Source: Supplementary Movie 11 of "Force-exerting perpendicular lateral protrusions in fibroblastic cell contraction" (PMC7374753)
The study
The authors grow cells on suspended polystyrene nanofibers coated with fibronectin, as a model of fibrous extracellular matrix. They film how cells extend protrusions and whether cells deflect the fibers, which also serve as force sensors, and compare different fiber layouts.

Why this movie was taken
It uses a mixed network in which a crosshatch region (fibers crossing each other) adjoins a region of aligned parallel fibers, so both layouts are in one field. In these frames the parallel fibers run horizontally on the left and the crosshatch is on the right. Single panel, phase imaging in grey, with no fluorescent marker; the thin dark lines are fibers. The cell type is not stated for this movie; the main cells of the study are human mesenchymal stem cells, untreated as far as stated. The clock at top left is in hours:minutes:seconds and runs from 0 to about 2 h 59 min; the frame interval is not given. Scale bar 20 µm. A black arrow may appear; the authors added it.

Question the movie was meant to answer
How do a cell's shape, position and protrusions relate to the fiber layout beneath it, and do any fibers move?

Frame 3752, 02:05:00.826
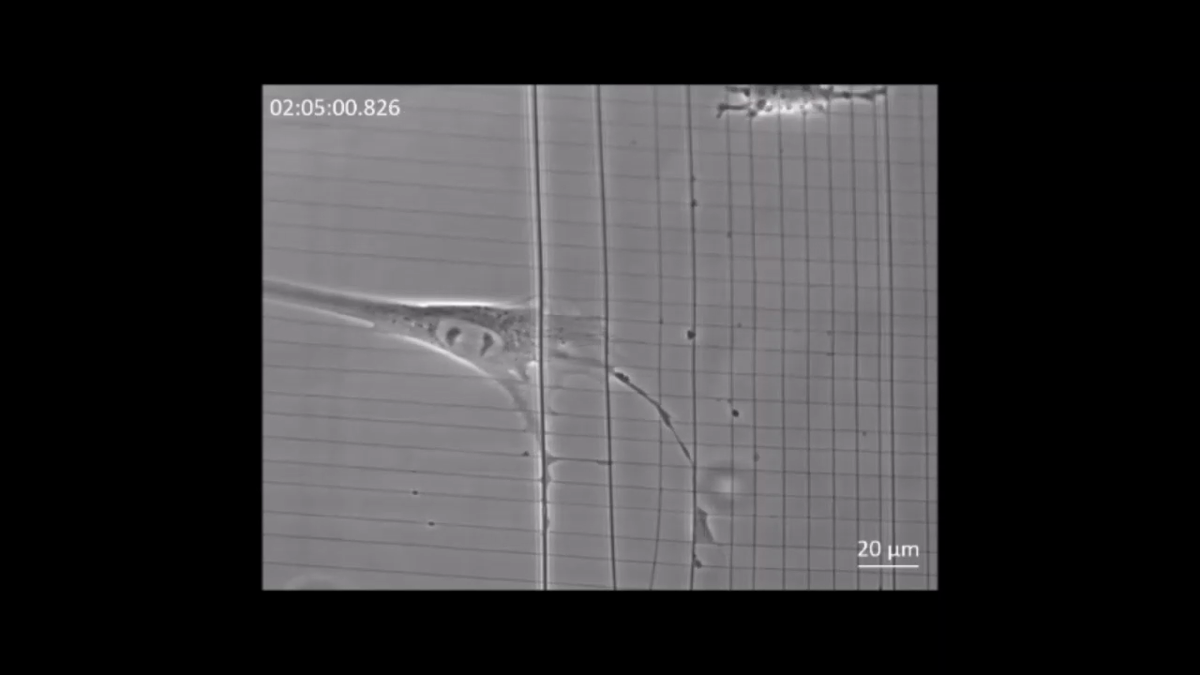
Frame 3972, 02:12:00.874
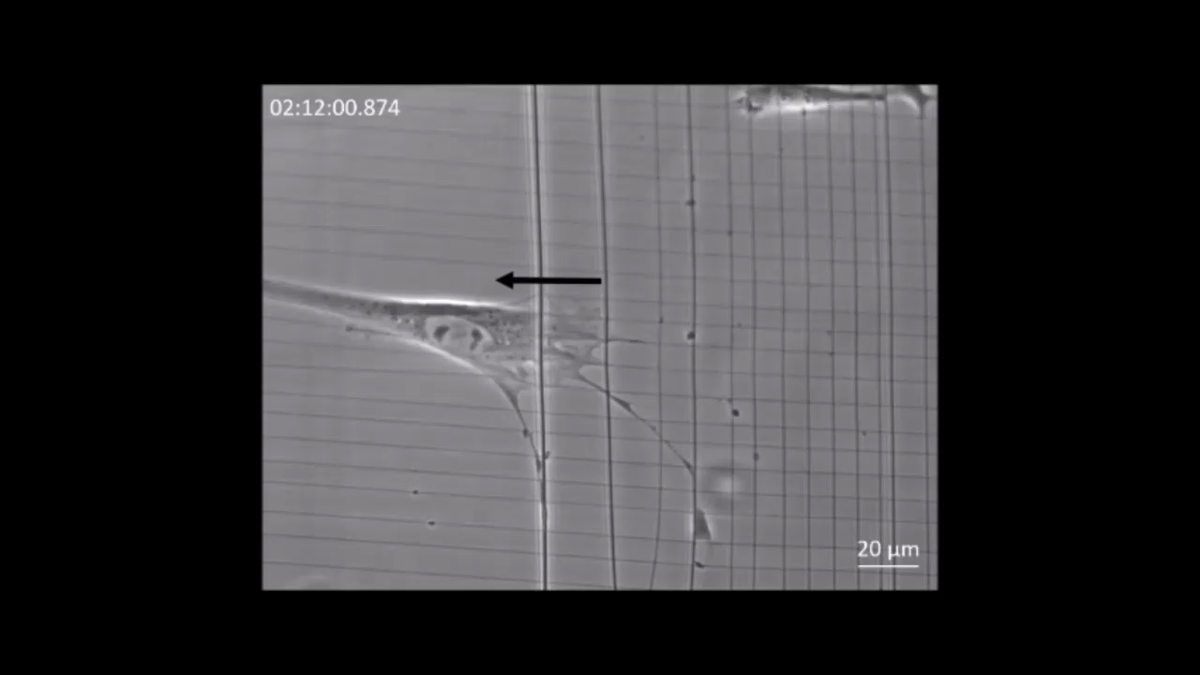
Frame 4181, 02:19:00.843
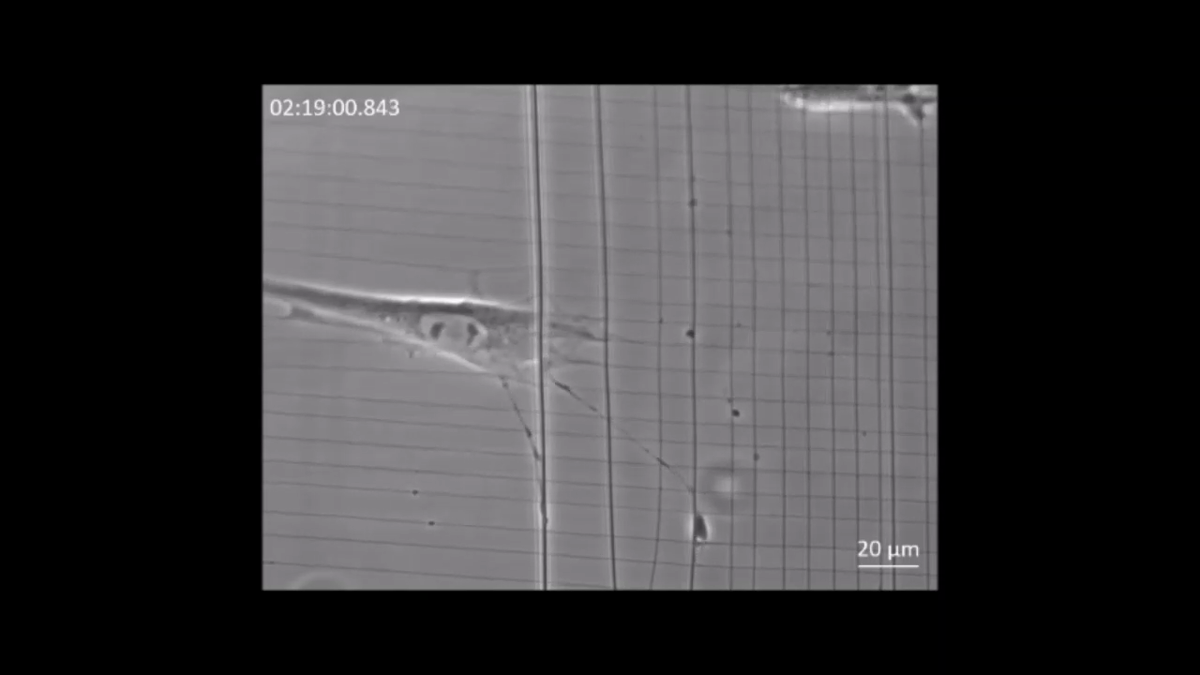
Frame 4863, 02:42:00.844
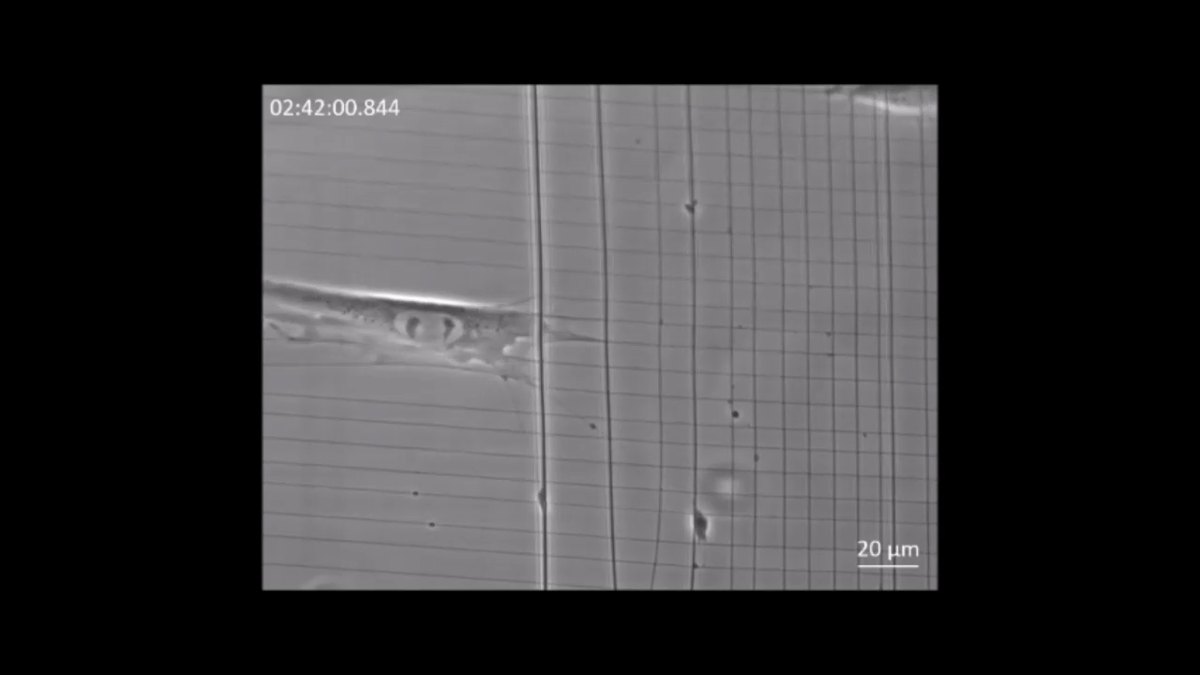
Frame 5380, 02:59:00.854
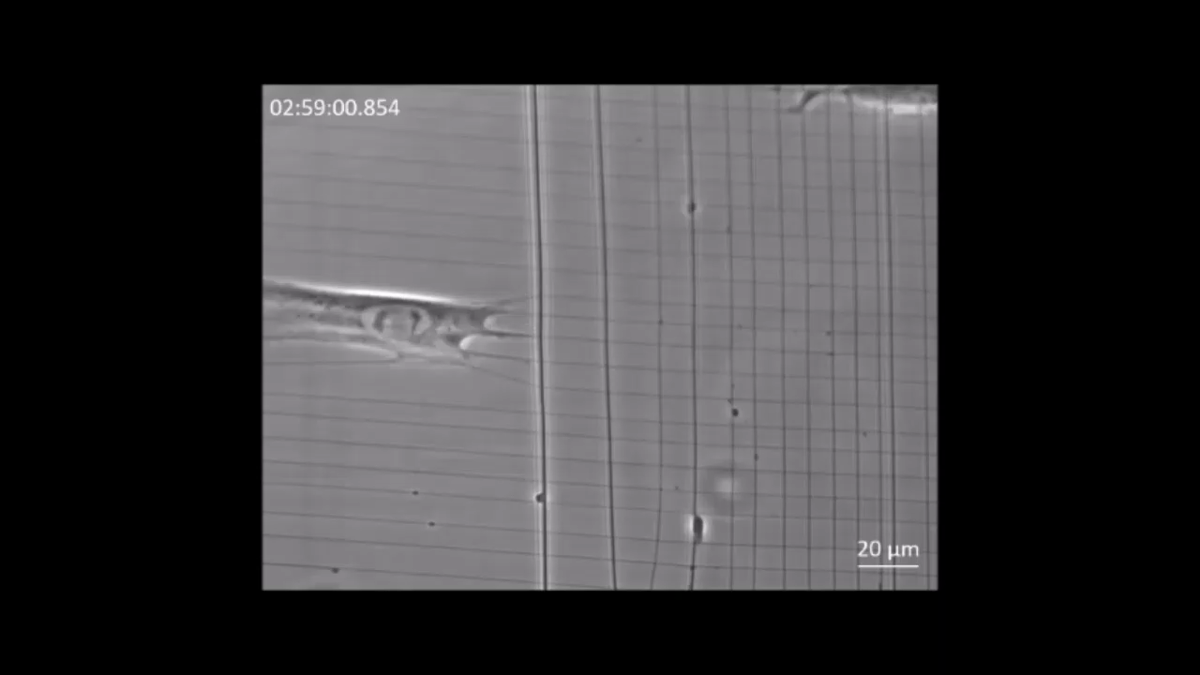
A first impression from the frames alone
A cell-free bead, still for over an hour, suddenly runs about 40 µm along a fiber and joins another bead. Seen: a dark bead sits at one crossing of the fourth vertical fiber from about clock 1:06 to 2:19. It is about a quarter-field higher along the same fiber at 2:23 and has reached a second, smaller bead by 2:28, which then looks larger. No process is visible on either side of it. Inference: the bead is probably membrane-wrapped material on an invisible tube coating the fiber, pulled after a lower tether failed, or drawn by surface tension toward coalescence. The run overlaps the fading of the main cell's crosshatch thread, which ends on the same fiber, and the second cell touched this fiber at the start, so either cell could own the tether. The background describes only attached protrusions and fiber deflection, not long-range motion of shed material.

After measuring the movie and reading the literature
Shed cell speck runs along fiber, joins another
In one movie, a speck shed by a crawling cell wandered for half an hour, sat beside a fiber for about 80 minutes, then moved 40 micrometres along it in three minutes and stuck to another speck; what carried it could not be seen.

The tests that would decide the cause could not be run: there is no membrane dye and only one image a minute. The one test for a thread in the mesh gap was negative.

The run itself is real, once, in one movie. A dark speck 2-3 µm across sits beside a vertical fiber for about 80 minutes, then moves along it in steps of 8.3, 17.0 and 15.0 µm and meets a smaller bead 40 µm higher. It is caught in flight twice. A search of the cell-free mesh finds no other particle entering, only beads jittering at known sites. Neighbours and field hardly move.

Two parts of the first reading change. First, the speck was not a quiet bead that suddenly woke. It came off the main cell's trailing edge, crossed open mesh, tumbled, hovered, jumped back and only then settled. The second bead had come up the same fiber earlier, and a third speck also climbed. Second, the two beads stick together but are not seen to fuse: 35 minutes later the pair is still lumpy, and two lobes reappear as it swivels. That speaks against surface-tension coalescence.

Two causes stay close. Hovering in one focal plane in a mesh hole, with steps far smaller than free diffusion predicts, says the speck was then held by something thin. A nearby visible thread carries a creeping bead. I therefore prefer remnants of retraction threads, at about even odds. Loosely stuck debris moved by a medium current remains nearly as likely: it explains open-mesh travel, the shared upward direction in 3 of 3 specks and the lumpy clump. Diffusion alone is too slow.

The proposed trigger, a lower tether failing, was not seen. The main cell's thread outlasts the run. It does shift, and its bead speeds up, within about a minute of the run, but one coincidence proves nothing. The second cell has no process on the fiber then.

Of four other movies, Movie 12 shows beads sliding together slowly over hours. Movies 1, 15 and 16 showed nothing on sparse sheets, which cannot exclude it.

The paper does not mention shed beads in the text passages, Fig. 5 or the three supplements searched. Puncta moving and coalescing on retraction fibers are already in print (PMC9950420). This is a single new case of a known kind.

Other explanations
1. Loose debris that unsticks, drifts in a medium current and re-sticks, about 38%. For: tumbling and two-way wandering through open mesh (the first reader's own refutation sign), 3 of 3 specks went up the image, and the clump stays lumpy like sticking debris. Against: long hovering in focus; 40 µm in 3 min is about 4 times the 9.7 µm rms of free diffusion, so a current is needed; no free specks seen drifting; path held to one fiber line. Not excluded: fixed beads cannot report a current and 1-min sampling would miss fast particles.
2. Pull by the second cell, about 5%. For: its processes reached this fiber until about frame 880. Against: none there at 2:18-2:24; bead stops mid-fiber.
3. Pull or release through the main cell's thread, about 4%. For: the thread moves sideways about 5 px at 2:22-2:25, and its bead speeds up from 2:23 to about 2-3 µm/min, within a minute or so of the run. Against: still present afterwards, wrong shape for a snap; n = 1 coincidence.
4. Self-motile cell fragment, about 2%: changing outline, but it tumbles and shows no protrusion.
5. Artefact or particle swap, under 1%.

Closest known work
Nearest: PMC9950420 (opened at keyword passages). Live imaging shows small puncta moving along retraction fibers and coalescing into swellings; swellings also move along pulled membrane tubes. Same: bead travels along a line and meets another. Differs: dyed, visible retraction fibers there; here a 2-3 µm phase-dark body by a polymer fiber, no visible tube, no proven fusion. Left as new: only the 40 µm run after an 80 min pause, seen once.
PMC6334941 (opened at passages): theory; drag on a body inside a membrane tube rises at least about a thousandfold, which counts against passive motion INSIDE a tube. 
PMC7617726, PMC11473597 (abstracts only): migrasomes on retraction fibers. PMC10497540 (abstract only): protrusions coil on fibers.

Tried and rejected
Averaged difference images for a tether: none seen, thicker visible thread detected as control. Duplicate-frame count inflated by compression; minutes taken from the clock. Main track locked on a fiber crossing at min 33-41, not used. Automatic track of the small bead failed, replaced by seeded positions. Mass after joining 656-794 against about 1090 expected: not additive, not used as support. Automatic core counting gives one core from min 145 because the dark fiber links the lobes; the eye sees two lobes in several frames. Bead tracking in Movie 16 latched onto fibers, so it is no negative result. Movie 1 sheet: nothing comparable noticed.

